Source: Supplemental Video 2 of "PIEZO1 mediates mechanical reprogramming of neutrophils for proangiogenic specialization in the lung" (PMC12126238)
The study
The authors image neutrophils in living, anaesthetised mice, compare their movement, shape and calcium signalling in different tissues, and ask whether the physical surroundings of blood vessels influence these cells.

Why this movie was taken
It is part of the basic description of neutrophils in the lung at steady state, without infection or injury. The mice are Ly6G-Salsa6f: only neutrophils express Salsa6f, a fusion of tdTomato (red, marks the cell) and the calcium sensor GCaMP6f (green, brighter when calcium rises). Blood vessels are labelled by intravenous FITC-dextran, shown in grey. The left lung is viewed through a suction window. Single panel. The methods give a 6 µm Z-stack at 3 µm steps every 5 s for in vivo calcium imaging; the printed clock runs from 0:00:00 to 0:10:05. Scale bar 20 µm. Arrows, where present, were added by the authors. Thin red lines are probably computer-drawn cell tracks, but the legend does not say.

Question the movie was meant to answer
How do neutrophils move and change shape in the lung, and does their calcium signal change over time?

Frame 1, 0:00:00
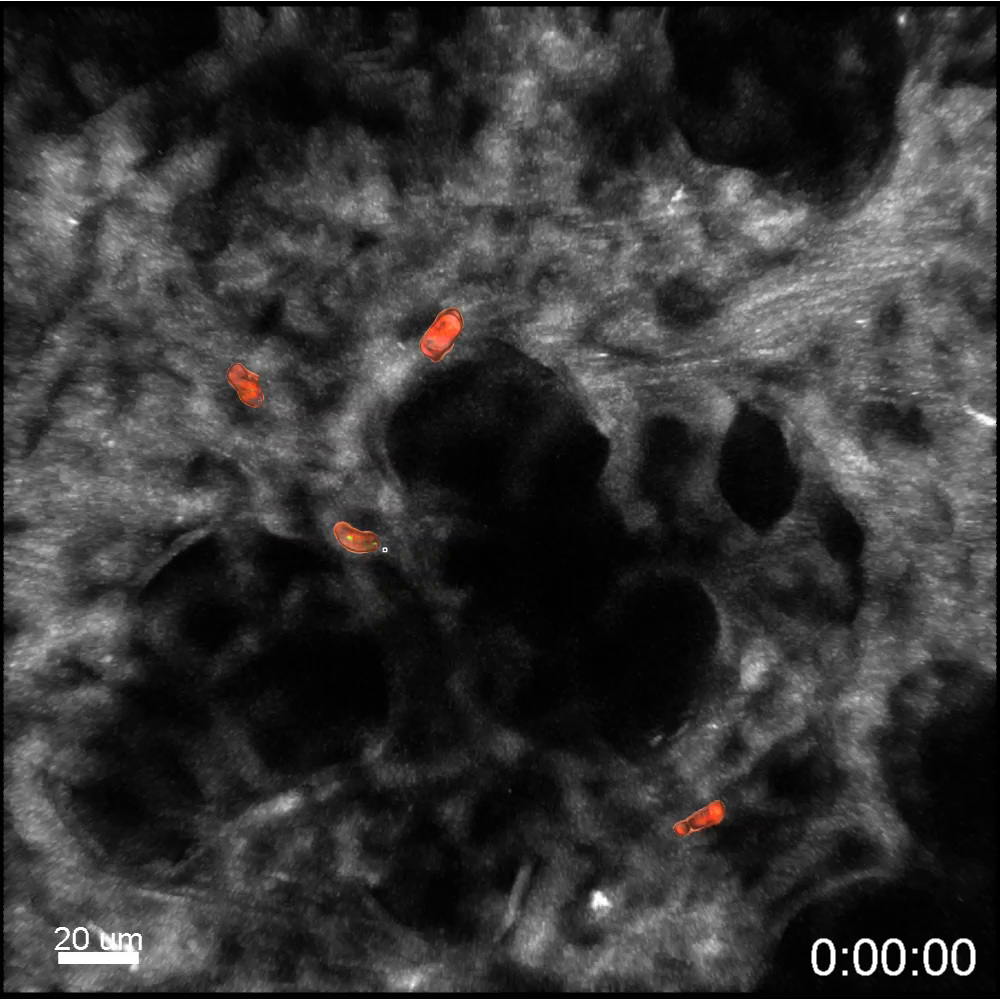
The lung's gas-exchange surface is a mesh of capillaries wrapped around air sacs. FITC-dextran fills the plasma, so the perfused bed appears as a near-continuous sheet, while the alveoli, many tens of micrometres across, exclude the dye and stay dark. Streaks within the sheet probably reflect blood flowing during the scan. In other work, many lung capillary segments are narrower than a neutrophil, so these cells must deform to pass and often pause, forming a resting intravascular pool. Squeezing could act on the cell mechanically, for example through stretch-sensitive calcium channels, and calcium in turn can influence the cytoskeleton and adhesion. The recording asks whether movement, shape and calcium vary together without infection.

Four neutrophils are present, scattered singly through the capillary bed and next to alveoli, with no cluster that would suggest inflammation. All are elongated rather than round, roughly 12–14 µm long and 6–8 µm wide; one is bent beside an air space and another is pinched near one end, as expected if narrow vessels mould them, though active crawling could also elongate them. tdTomato dominates, so calcium is mostly low; only the bent cell shows small GCaMP6f spots, possibly local calcium rises. FITC overlaps GCaMP6f spectrally, so such faint spots need caution. Whether any cell is moving or arrested cannot yet be judged.

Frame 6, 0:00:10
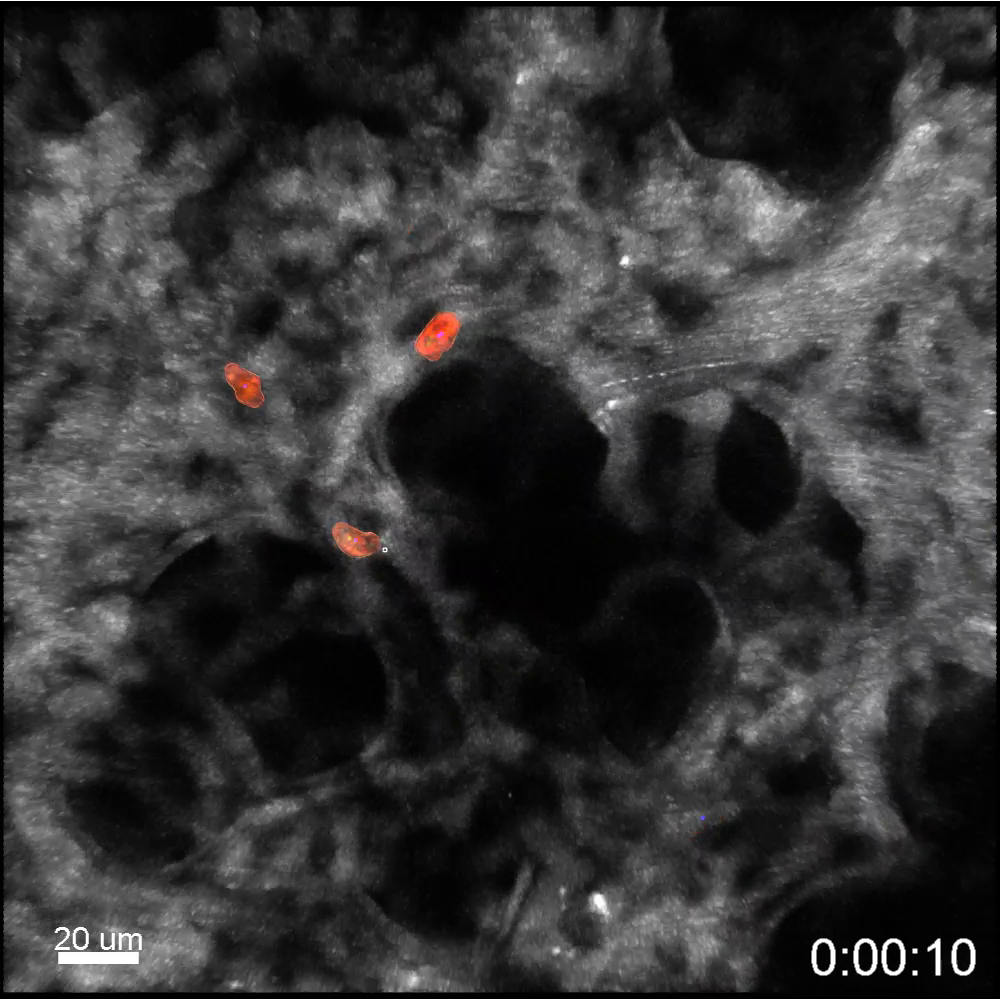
The lung's neutrophils now separate into retained and transient cells. Three hold their places beside the air spaces for 10 s while plasma texture keeps changing around them, so they are probably lodged by narrow capillaries, adhesion or both. Their outlines change only slightly, too little to show crawling.

A fifth neutrophil appears at 5 s, thin and dumbbell-shaped, as if squeezing through a constriction, and is gone by 10 s. Leaving its roughly 10 µm length behind within one 5 s interval would need about 2 µm/s, well above typical neutrophil crawling, so blood flow probably carried it. The lone cell on the far side of the alveoli shrinks to a tapered body, then also disappears: it was probably released, but either cell could have slipped out of the 6 µm stack.

No retained cell shows a sustained, cell-wide GCaMP6f rise. A point left where the lone cell vanished is probably a tracking marker, so similar central points are not evidence of calcium.

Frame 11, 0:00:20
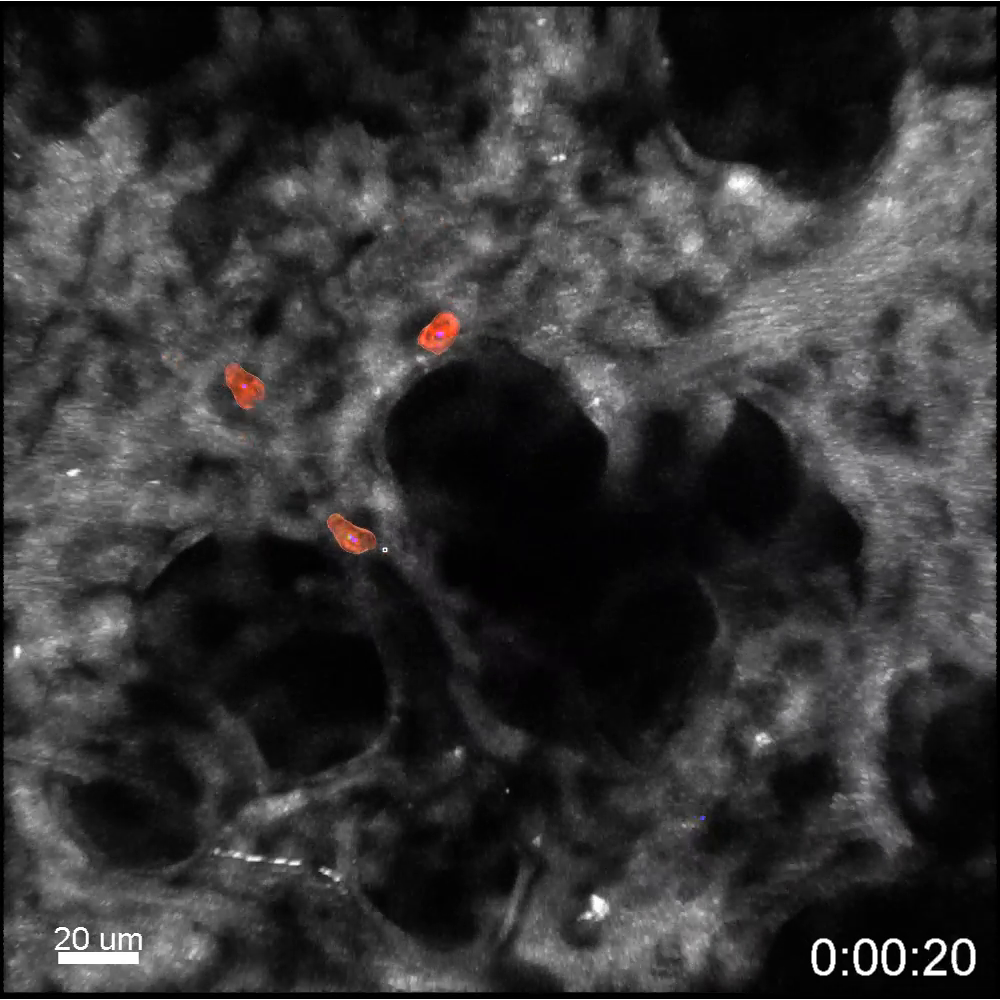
The three retained neutrophils stay lodged for another 10 s, but retention does not mean a fixed shape. The cell beside the large alveolus changes most: it shortens from about 13.7 to 12 µm between 10 and 15 s and stays compact at 20 s, while its centre moves less than 1 µm. That is a change of form in place, not migration; it may be relaxing after entering a wider stretch of capillary or contracting actively. The bent cell beside the air space lengthens by only about 1 µm at 20 s as its centre shifts about 1.5 µm, and the deeper cell hardly changes. The dark alveolar area also grows slightly over this interval, so a small depth shift could contribute.

Flow apparently continues around them. A dashed bright streak runs along one septum at 10 s and another at 20 s, probably small bright objects in the blood caught repeatedly as they travelled during a scan.

None of the three shows a clear cell-wide GCaMP6f rise, so the reshaping has no obvious calcium counterpart yet. The point where the lone cell vanished persists, supporting its reading as a tracking marker.

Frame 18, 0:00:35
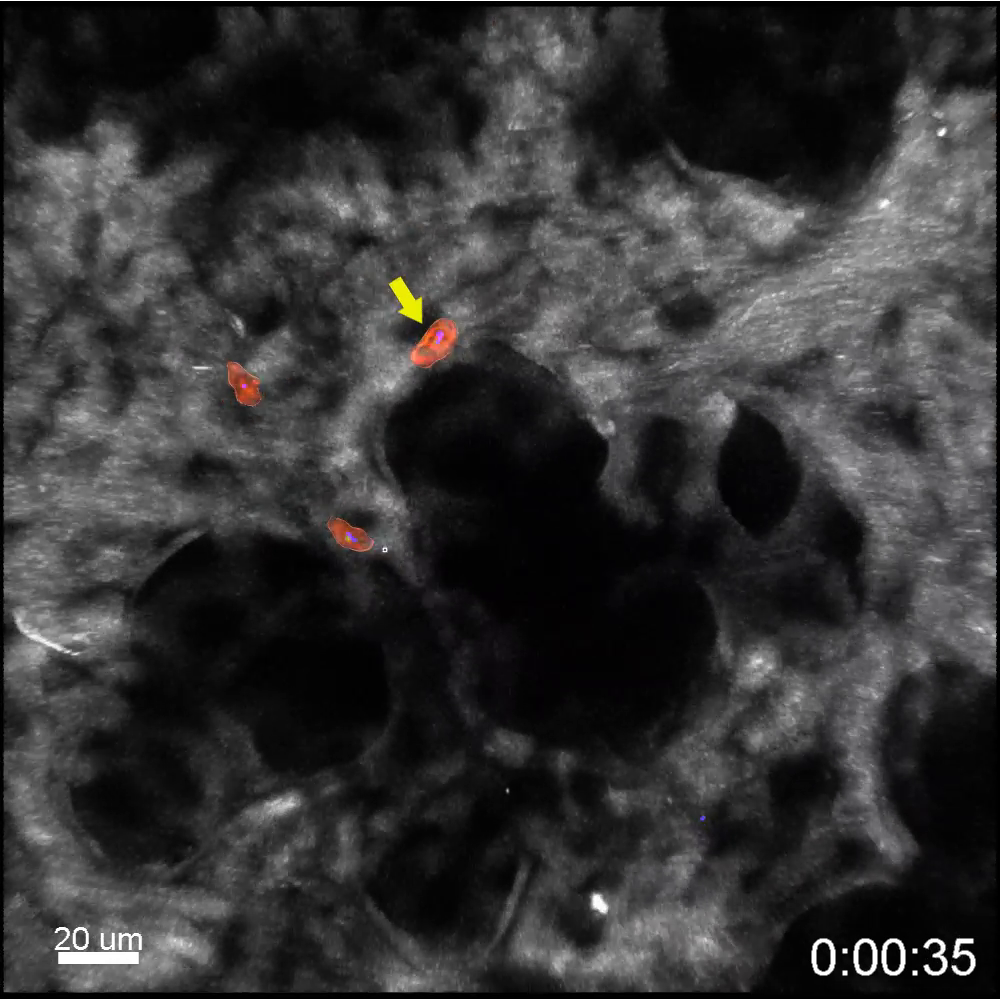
The neutrophil beside the large alveolus fires a brief calcium rise, the first in this recording. GCaMP6f is low at 25 s, roughly doubles relative to tdTomato at 30 s, most obviously near the cell margin, and is back near its starting level by 35 s, so this moderate pulse lasted less than about 10 s. The other two retained cells stay low and the nearby plasma does not brighten to match, which argues against FITC overlap and a tissue-wide trigger.

The cell also changes shape: by 30 s one end begins to extend along the alveolar margin, and at 35 s it is longer, about 15 µm against 12 µm before the pulse, its centre displaced only about 2–3 µm. Five-second sampling cannot show which came first, though most of the lengthening is seen after the calcium peak. Stretch-gated entry during squeezing is possible, but so is receptor-driven store release.

Another neutrophil appears between air spaces at 25 s and is gone by 30 s, probably carried through by flow, though it could have left the imaged depth.

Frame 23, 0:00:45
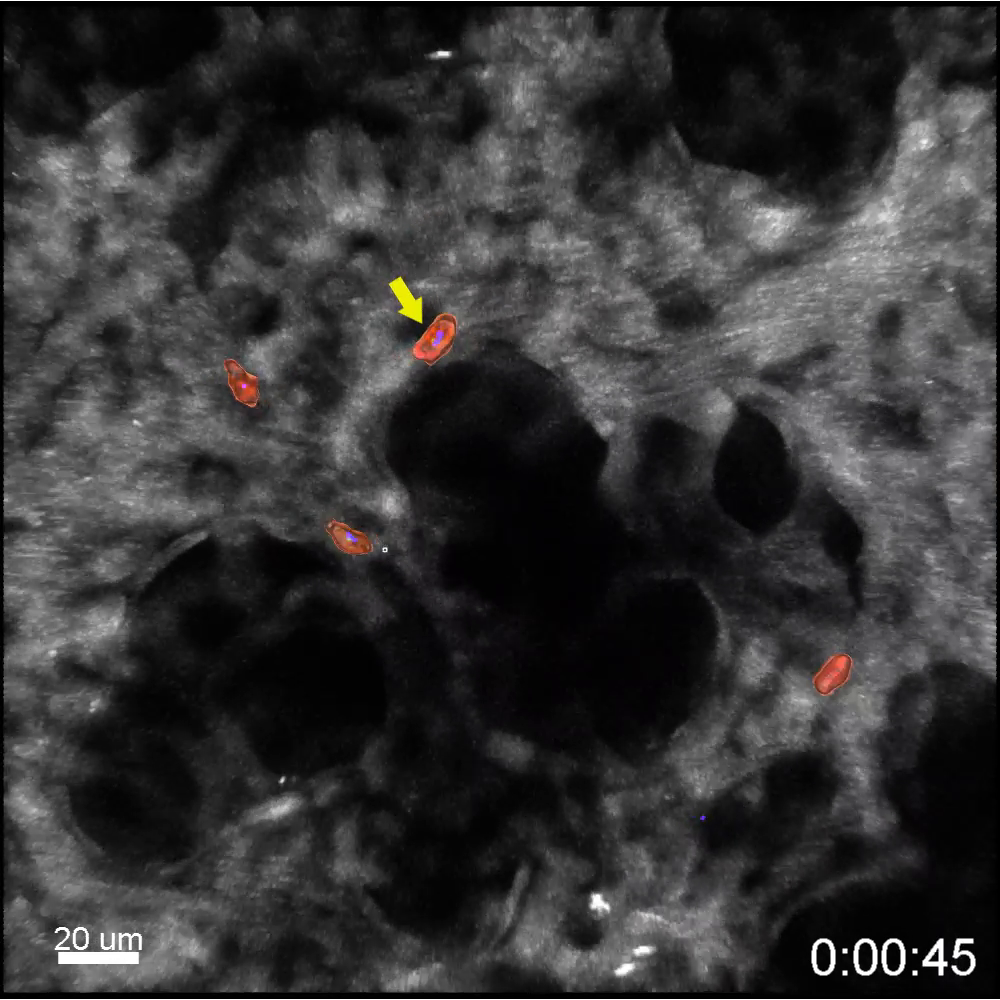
The neutrophil beside the large alveolus settles after its calcium pulse without leaving its site. Its GCaMP6f stays within or close to its pre-pulse range relative to tdTomato at both 40 and 45 s. The cell remains elongated along the alveolar margin, reaching nearly 16 µm at 40 s, and its centre ends only about 1 µm from where it was. The pulse therefore led to neither release nor sustained crawling within 15 s, and the elongated shape has outlasted it. Confinement, adhesion or slower cytoskeletal remodelling could be holding that shape.

The other two retained neutrophils also stay in place with low calcium. The one deeper in the capillary bed narrows slightly at one end, a change too small to call migration.

A new neutrophil is present by 45 s on the far side of the alveoli, where none was seen at 40 s. It is a smooth oval, roughly 12 µm long, with strong tdTomato and no obvious GCaMP6f rise. Blood flow probably delivered it, though it could have entered from another depth. Whether it will lodge there is not yet clear.

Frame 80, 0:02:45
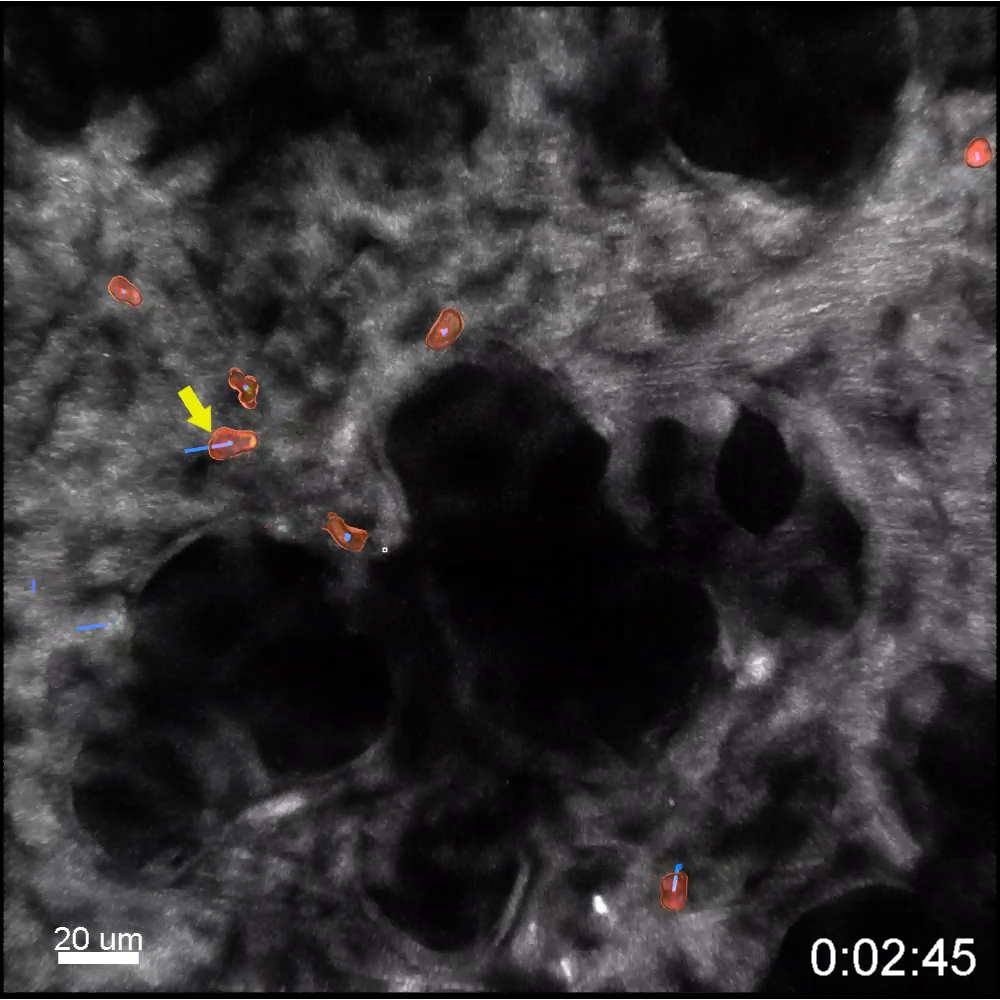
The retained neutrophil beside the large alveolus fires again, far more strongly, and still does not leave. At 0:50 GCaMP6f floods the whole cell, about five times its 0:45 level relative to tdTomato; it declines through 1:00 and is back at baseline by 1:10. The other two retained cells stay low. The cell shortens from about 15 to 12.6 µm at the peak, so this pulse accompanies recoil, not visible squeezing; active contraction or a late response to the earlier stretch could explain it.

Flow then delivers a neutrophil that lodges and deforms. It is round at 2:20, about 11 µm farther along at 2:25 (roughly 2 µm/s, too fast for typical crawling), then stays put for 20 s. It lengthens to about 12–13 µm and narrows at its forward end, as expected if it is wedging into a tighter segment. GCaMP6f brightens slightly at that end at 2:45, after deformation is under way; stretch-gated calcium entry is possible, but adhesion signalling could do the same.

The three original neutrophils are still near their sites, the deeper one now lobed. Rounded cells pass through between 2:05 and 2:20. The deeper cell vanishes at 2:25 but reappears in place by 2:35, so disappearance alone does not prove release.

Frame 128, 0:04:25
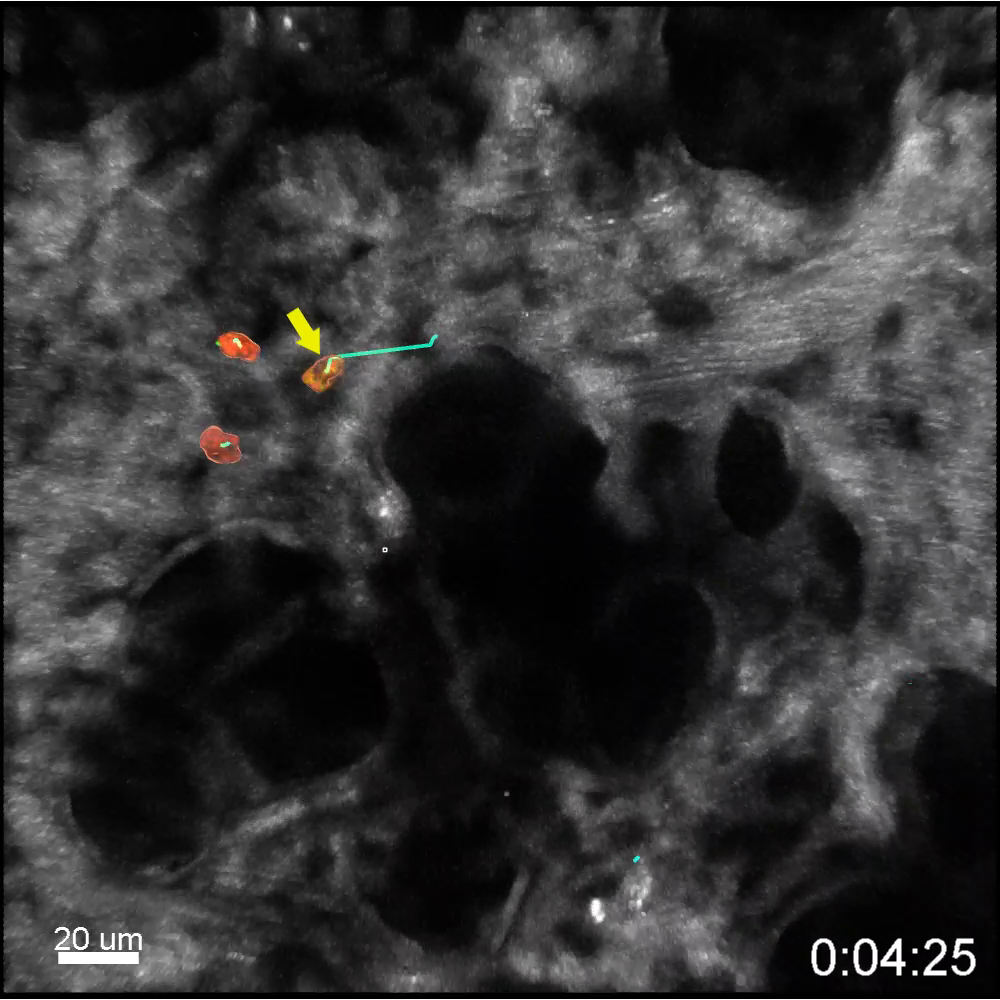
Calcium in the wedged neutrophil becomes cell-wide, then a long-arrested neighbour works free, hops to a new site and raises its own calcium. In the wedged cell, the signal first seen at the narrowed end fills the whole body at 2:50 and is nearly back to baseline by 2:55, while the cell stays in place. Entry at the squeezed end followed by spread would fit, but 5 s sampling cannot prove that it started there.

The cell beside the large alveolus holds its place until 4:00 while pushing a thin, knob-tipped extension toward its later path, as if one end had entered a narrow segment. By 4:05 it appears, rounded, about 25 µm along the bed: roughly 5 µm/s, so flow, not crawling, probably carried it. It then shifts about 4 µm and elongates slightly by 4:15. GCaMP6f is still low at 4:20 but bright across much of the cell at 4:25, so calcium follows re-lodging and deformation. That order fits stretch-gated entry, though new adhesion could also trigger it.

The wedged cell's dumbbell shape becomes compact after 4:05. The bent and deeper cells are gone by 3:15 and 3:20, so the initial retention was prolonged pausing, not permanent residence, unless they left the imaged depth.

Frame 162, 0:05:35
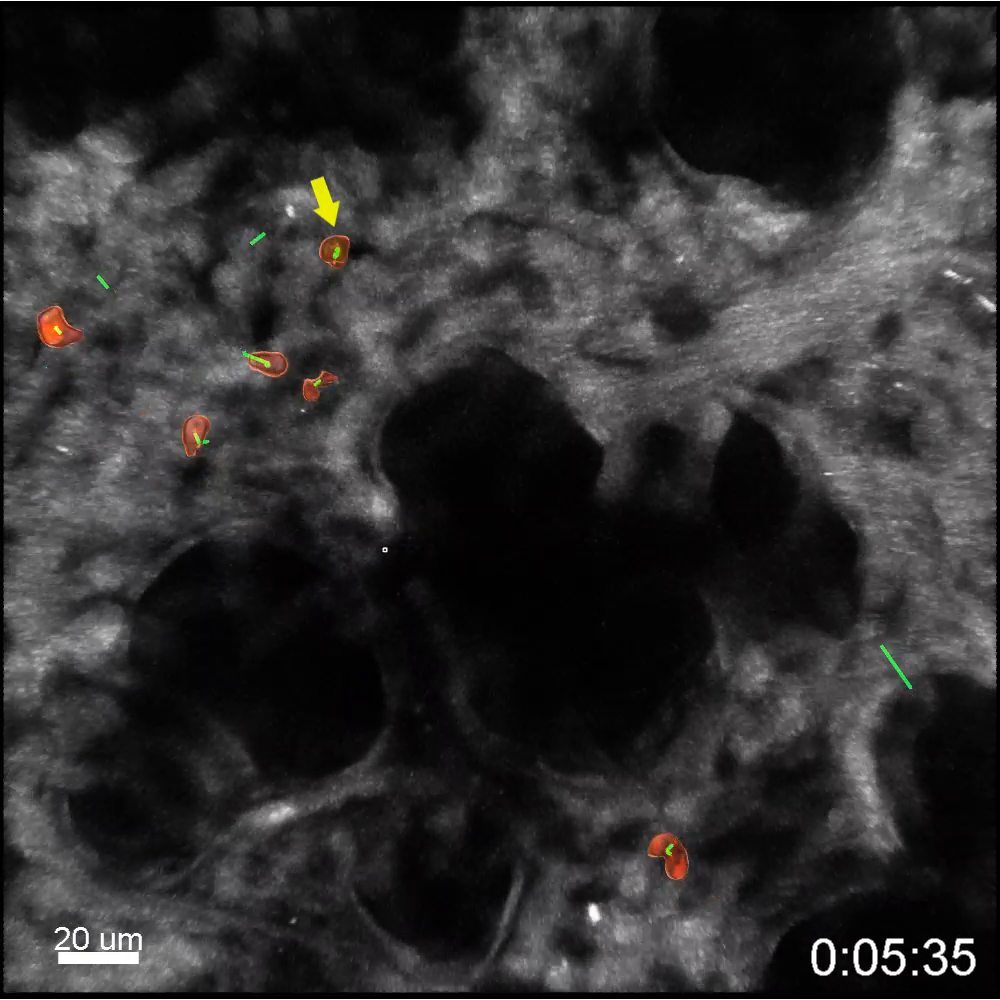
The capillary bed sorts a burst of neutrophils into those that pass and those that lodge. Four new cells appear beside the resident ones by 4:50. Three leave within 10 s, while one stays and forms a tapered tail. Near the opposite alveoli, another cell moves about 13 µm in 5 s before disappearing, as expected for transport by flow.

The neutrophil that flashed at 4:25 keeps its calcium up for at least 10 s, brightest at 4:35, then drops near baseline by 4:40. It stays lodged and becomes narrower and hooked after the pulse: its pulse ended without release, and deformation alone does not keep calcium high. Its neighbour thins and slips about 6 µm between 5:05 and 5:10, then stops again without a clear calcium rise.

The arrowed cell is seen at 5:05, missed at 5:10 and back at 5:15 with a tapered end. GCaMP6f rises abruptly across most of its body at 5:30, well beyond the track overlay, and has partly faded at 5:35. Calcium again follows lodging and reshaping, but not every squeeze evokes it. Stretch-gated entry that needs a threshold strain, or adhesion signalling, could explain this.

